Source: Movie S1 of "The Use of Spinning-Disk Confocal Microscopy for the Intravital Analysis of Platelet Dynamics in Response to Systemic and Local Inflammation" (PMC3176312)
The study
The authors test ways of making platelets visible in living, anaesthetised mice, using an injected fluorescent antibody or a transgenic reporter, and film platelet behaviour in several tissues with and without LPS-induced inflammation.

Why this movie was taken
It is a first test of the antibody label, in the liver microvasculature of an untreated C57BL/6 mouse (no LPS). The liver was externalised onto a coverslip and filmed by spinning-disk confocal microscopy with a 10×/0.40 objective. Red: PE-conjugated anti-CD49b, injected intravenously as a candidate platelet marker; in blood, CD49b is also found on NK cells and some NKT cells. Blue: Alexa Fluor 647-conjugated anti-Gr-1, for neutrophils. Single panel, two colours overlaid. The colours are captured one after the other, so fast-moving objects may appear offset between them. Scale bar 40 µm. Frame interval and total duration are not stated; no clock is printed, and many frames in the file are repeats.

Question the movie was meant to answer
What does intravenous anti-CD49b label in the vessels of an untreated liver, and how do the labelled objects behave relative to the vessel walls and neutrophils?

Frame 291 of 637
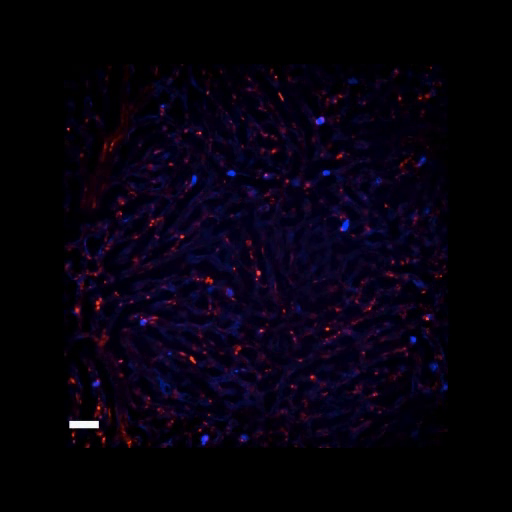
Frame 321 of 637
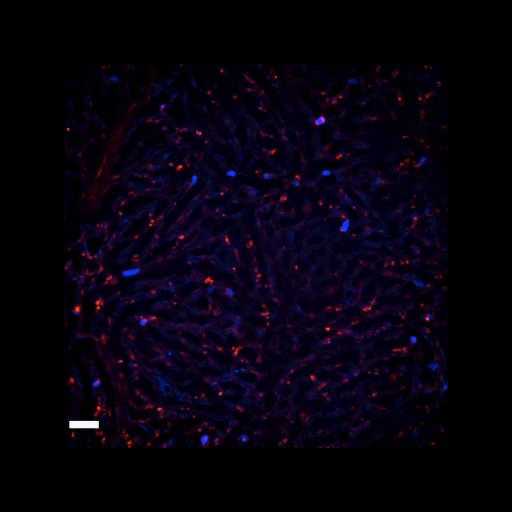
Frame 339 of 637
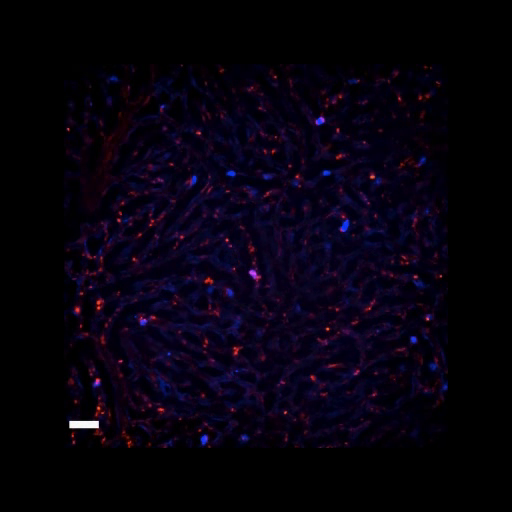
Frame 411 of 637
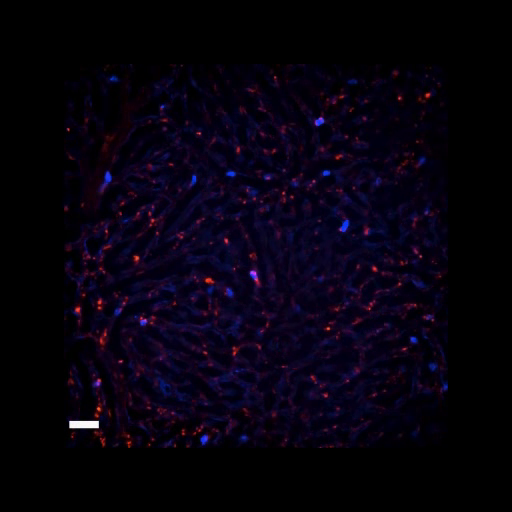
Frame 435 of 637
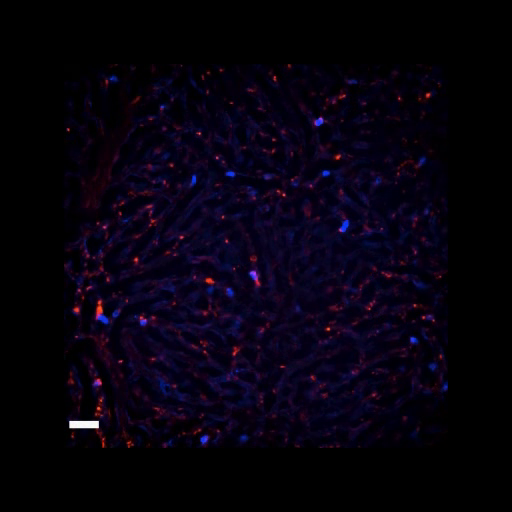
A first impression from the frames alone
Three different objects successively stop at one spot in the same sinusoid. Seen: the bright CD49b punctum creeps down the central sinusoid and reaches its farthest position by about frames 271-291, then fades by 307-321. By frame 339 a Gr-1+ cell carrying CD49b lodges within several micrometres of that position and stays. The round, cell-sized CD49b+ object then creeps down the same channel and halts against that cell by about 513. The CD49b tail of the Gr-1+ cell also lies close to where the punctum had been. The notes follow each object separately and do not say that they share a stopping point. Inference: the site may be a local trap, such as a narrowing, a branch, a Kupffer cell body or an adhesive patch. Some of the neutrophil's CD49b might even be material already held there. Coincidence remains possible with only three objects.

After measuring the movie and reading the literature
One lodged neutrophil, not a three-object trap
In one liver vessel of an untreated mouse, a neutrophil lodged against a slowly sliding platelet-like speck that had not stopped there, and a larger labelled cell creeping behind later came to rest against the neutrophil; one blocking cell could explain this without a special trapping spot, but the cause is untested.

What made these objects halt cannot be settled here: the movie has no lumen or Kupffer-cell label, and there is one event. What can be tested is whether three objects share a stopping point. I collapsed the repeats to 109 distinct images, removed about 2.3 px of drift and plotted intensity along the channel against time.

The objects do meet, 3 of 3. The bright CD49b punctum slides down the channel from frame 1 and lies about 7 µm from the Gr-1+ cell's centre when that cell lodges at frame 337. The larger ring-like CD49b+ cell, matching the paper's description of NK cells (Fig. S2), rests about 11 µm upstream of the Gr-1+ cell by frame 559. The reader's refutation conditions are not met.

They do not, however, show a shared stopping point. The punctum did not pause at 271-291 or vanish by 321: it was still sliding and visible at 331. Its track, extended, agrees with the later red tail for six of seven fit windows (rms 0.9-1.3 px, against 1.8 px for a motionless spot), but the full-track fit fails (2.8 px), and red signal at the site rose after the merge. So the tail is probably the punctum plus other CD49b, rather than the punctum alone. The round cell's rest against the neutrophil suits simple blocking, but it had slowed as much earlier in 8 of 46 overlapping windows with no obstacle that we can see. Blocking is therefore likely, not shown.

The reader's suggestion that some CD49b was already at the site gains support. The neutrophil, however, was accompanied by its own CD49b blob in transit (one image). Did the platelet catch it? The site was in the brightest 1% of vessel positions for prior steady red, but the other three of four abrupt arrivals landed on unremarkable sites, and this site was picked after the fact. Coincidence stands. A near-static red spot and a nearby branch leave a weak case for a trap.

I found no repeat in four other movies, though none was searched case by case. Platelet strings beside neutrophils are common by eye after LPS. The nearest known work is the source itself: downstream-edge aggregates under LPS, and control neutrophils largely free of platelets. A review describes T cells docking on platelets. Left as new is one unreported sequence in one untreated liver: modest interest, a case of a known kind.

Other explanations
1) A local trap (narrowing, branch, Kupffer cell or adhesive patch) holding all three, about 12%. For: near-static red spot at the site from frame 1; a branch near y≈286; tail slows (0.29 to 0.18 px/image) after 457. Against: the punctum slides in without stopping; the round cell rests one cell diameter upstream. No lumen or Kupffer label.
2) The neutrophil was captured by platelets already there, about 20% as a contributing cause (compatible with the best explanation). For: steady red near its landing site was matched by only 0.9% of vessel pixels. Against: 1 of 4 abrupt arrivals; the others rank at 32% (2 prior images only), 86% and 74%, and this site was chosen after seeing it.
3) Coincidence of the punctum's and neutrophil's positions, about 45% for that pair; n=1, cannot be excluded.
4) The tail is newly arrived platelets only, about 35%. For: extra red after the merge and brightening at 361-379. Against: the smooth advance at close to the punctum's earlier speed.
5) The round cell merely paused by itself next to the neutrophil, about 30%; it had paused before.
6) Drift, repeated frames or channel offset, under 3%: corrected or collapsed; offset matters only in the transit image.
These concern different links of the chain and are not all exclusive.

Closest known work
PMC3176312 (opened; nearest): platelets on neutrophils, downstream-edge aggregates under LPS, few on control neutrophils. Left as new: in one untreated field, 1 event in which a slowly sliding punctum was already there when the neutrophil lodged, and an NK-like cell came to rest behind it.
PMC7527534 (opened, review): iNKT cells crawl in sinusoids; effector CD8 T cells dock onto adherent platelets; says patrolling by liver-resident NK cells is unclear. Same idea of docking on platelets, different cells and setting.
PMC1073691 (NKT patrolling): tried, not in the open collection, not used as evidence.
PMC1550823 (title and abstract only): leukocyte and platelet sticking in rat liver in sepsis.

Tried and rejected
Punctum stops and fades before the neutrophil comes: rejected by drift-corrected kymograph and tracks.
All of the neutrophil's CD49b is site material: unlikely, a matching blob was beside it in transit (1 image).
General rule that neutrophils land on platelets: not supported, 1 of 4 arrivals.
My own first claim that the round cell slows only at contact: withdrawn, 8 of 46 earlier windows are as slow.
My own first claim of a 1 px tail prediction: narrowed, it depends on the fit window.
Site persistence percentile: discarded, ties at full persistence. Unconstrained round-cell ridge after 517: it sat at the search limit, replaced by a two-peak fit. Threshold onsets of blobs 13 and 15 are gradual; blob 2 rose gradually over several images; none counted as abrupt arrivals.

